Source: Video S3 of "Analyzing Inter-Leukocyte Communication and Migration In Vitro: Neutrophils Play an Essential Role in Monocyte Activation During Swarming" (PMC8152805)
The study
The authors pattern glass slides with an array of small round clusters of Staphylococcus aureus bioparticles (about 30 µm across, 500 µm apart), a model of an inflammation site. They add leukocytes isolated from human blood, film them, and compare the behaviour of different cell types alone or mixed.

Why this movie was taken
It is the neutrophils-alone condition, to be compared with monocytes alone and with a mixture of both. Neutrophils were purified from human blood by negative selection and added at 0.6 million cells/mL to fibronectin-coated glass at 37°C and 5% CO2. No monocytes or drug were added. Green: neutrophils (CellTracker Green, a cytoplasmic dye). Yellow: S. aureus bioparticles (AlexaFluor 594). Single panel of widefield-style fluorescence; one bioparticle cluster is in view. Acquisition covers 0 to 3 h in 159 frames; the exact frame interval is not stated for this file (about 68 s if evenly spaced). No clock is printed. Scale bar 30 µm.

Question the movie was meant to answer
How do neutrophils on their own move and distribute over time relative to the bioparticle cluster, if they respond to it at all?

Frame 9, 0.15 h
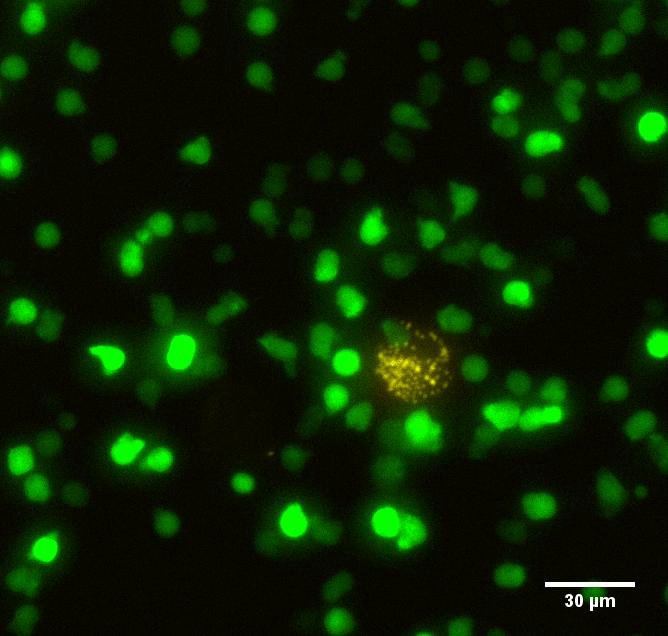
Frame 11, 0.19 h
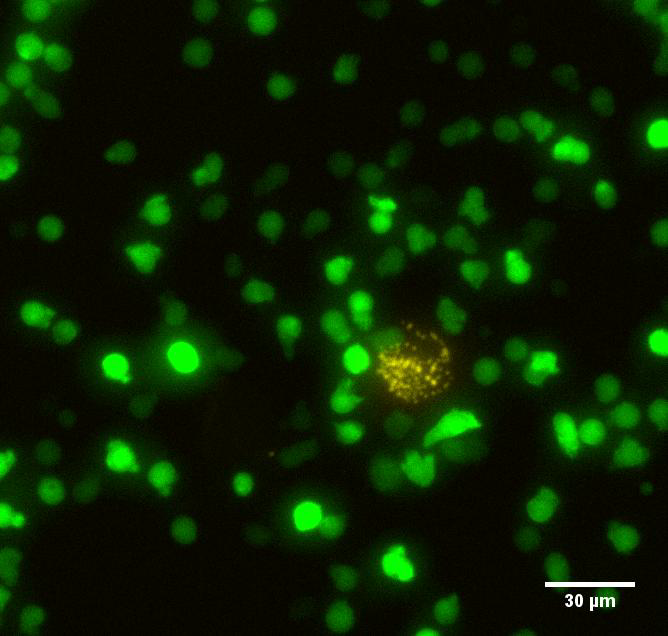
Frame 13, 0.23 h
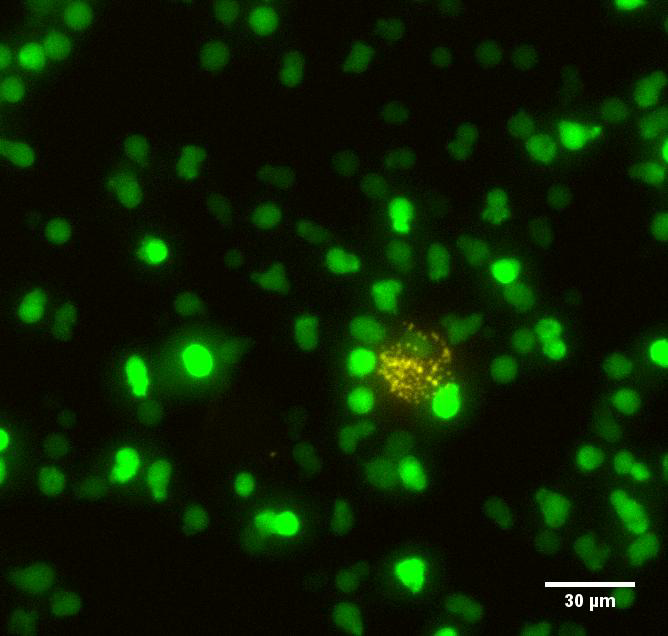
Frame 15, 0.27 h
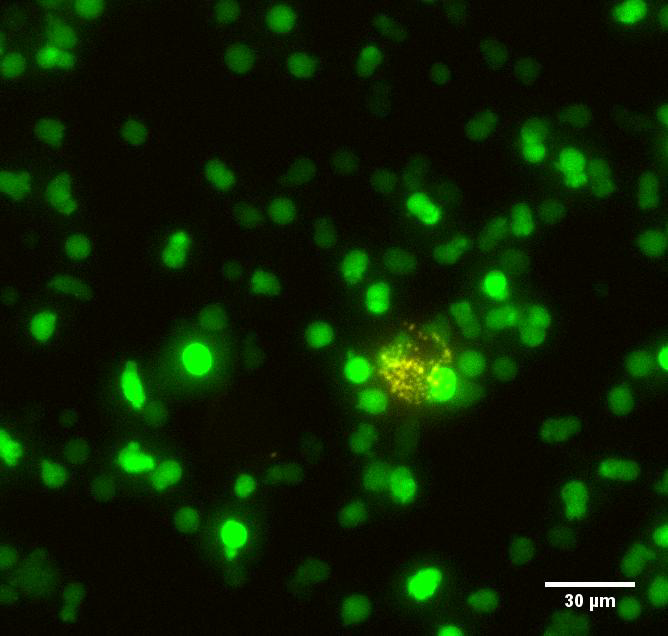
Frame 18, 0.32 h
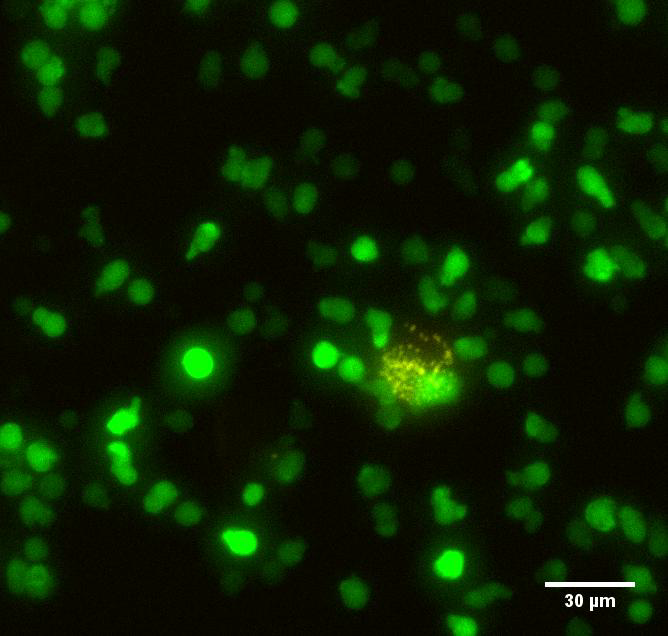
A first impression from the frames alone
Neutrophils parked beside the bacteria ignore them for about 20-25 min, then are taken in only when the swarm ignites. Seen: a bright round cell sits at or within roughly 15 µm of the left margin from about 0.15 to 0.59 h, and a dim round cell holds a similar place on the right, while others visit, leave or spread on the particles. By 0.68-0.70 h the bulk has expanded over both positions, and a bright cell, probably the left one, has moved to the lower-left edge of the mass. Identity across sampled frames is likely but not certain. Inference: the particles alone give little attraction even at about one cell diameter, so what changes near 0.6 h is probably a signal or contact supplied by engaged neutrophils. These bystanders act as natural sensors of when relay starts. Known from other work: swarming neutrophils relay LTB4.

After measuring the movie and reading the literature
Neutrophils wander near bacteria before swarm recruitment
One round white blood cell lingers within reach of the bacteria for about half an hour, but such stays also occur around empty spots in the dish, and the later inward rush of neighbours is the scouting-then-recruitment sequence that the source paper already describes.

What cannot be tested comes first. There is no LTB4 or calcium readout and no inhibitor, so the signal the reader proposes is inference. Only two neutrophil-containing targets were measured, and they disagree on the key point.

The reader described two round neutrophils flanking the bacterial particles, indifferent for 20-25 minutes and taken in when the swarm started. One of the two is real as described in place. The bright left cell can be followed to frame 32, but it wanders: in to 17 µm from the centre, out to 31, back to 18. The right-hand cell is probably several cells in turn. Neither can be followed with certainty into the mass: at frame 33 two bright cells stand where one had been.

Is the stay remarkable? Around particle-free points, 71-86% hold a cell as long when the outer limit is 28-32 µm; with limits of 33-36 µm, which keep the left cell's track whole, 15-27% do. Tracks break more often near the real target, which biases the test against it. So the stay is compatible with chance, though chance is not proved.

For the population in this movie the reader's timing is supported. In the ring 18-35 µm from the centre, steps inward and outward were 48 and 60 at frames 7-22, but 31 and 6 at frames 28-36. The last part exceeds all 300 virtual centres, and the 35-60 µm ring follows. Some neutrophils had settled on the particles earlier, from frames 11-16. Onset was graded, already suggestive at frames 23-27.

The mixed-cell movie goes against a general quiet period: its inner-ring neutrophils move inward from the first window measured, frames 7-22, with the outer ring joining at frames 37-44. It had neutrophils on the target early, which could explain the difference. With monocytes alone, 11 of 12 windows show no inward motion, in line with the paper.

The source paper already gives this sequence: random scouting, then recruitment by attractants from engaged neutrophils, with radial velocity rising after about 15 minutes in mixed leukocytes, and a legend stating that no gradient exists until neutrophils reach the particles. Zebrafish and chip studies supply the calcium and LTB4 background. What is left is one target where recruitment lagged engagement by about 15-20 minutes. That is weak evidence for a threshold, and many targets would be needed to test it.

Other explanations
1) The left cell's stay is chance occupancy in a crowded field: about 65%. For: 15-86% of virtual targets match it over nearly all limits tried. Against: biased by more track breaks near the real target, and under the limits that follow the cell best only 15-27% match.
2) Left cell poorly motile or unhealthy: about 30%. For: rounder than most (median eccentricity near 0.35; 8% of 50 long tracks at or below 0.36), saturated dye. Against: 2.4 µm/frame, near the field median of 2.9 for rounder cells. Viability untestable here.
3) Carried by neighbours or drift: about 20%. Neighbour correlation r=0.19, p=0.07, n=25.
4) Flanking cells merely overrun by the mass: not excluded for the pair; disfavoured for the ring population in S3, which moves inward.
5) Weak direct attraction to the particles or to the first engaged cells exists from the start: about 25%. For: S5 inner ring. Against: S3 frames 7-22.
6) Active refractoriness of bystanders: about 5%; no evidence.

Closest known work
Nearest: PMC8152805 (source, opened): same device and sequence, random scouting then neutrophil-made recruitment. Left over: only the frame-by-frame account of one target and one bystander.
PMC7372224 (passages opened): zebrafish wounds; calcium flux on contact with necrotic tissue or fluxing neutrophils promotes attractant synthesis in pioneer clusters; other organism and stimulus.
PMC10777075 (passages opened): S. aureus particle chip; ROS activation largely confined to cells on the pattern; summarises calcium waves and LTB4 reaching surrounding cells.
PMC9038224 (passages opened): review of pioneer neutrophils and LTB4 relay.
PMC9576560, PMC11705959 (opened, but the passages returned did not address this).
PMC8298094 (abstract only): swarms around a pioneer neutrophil in zebrafish.

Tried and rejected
Repeated frames: none in S3 (minimum difference 3.4). Target drift: a few µm, too small to matter. Identification by brightness at frame 33: defeated by saturation. Passive carriage: correlation not significant. First S5 channel (green minus blue) leaked particles and made static false tracks; replaced by green minus red. My earlier statement that broken tracks penalise real and virtual sites equally was wrong; the residence test was repeated over nine limits and the claim weakened. S5 residence test (top 18 frames, 95% of virtual targets as long) has the same tracking bias and S5 particle leakage; not relied on. No published account of single bystander cells was found; the search covers only open titles and abstracts.

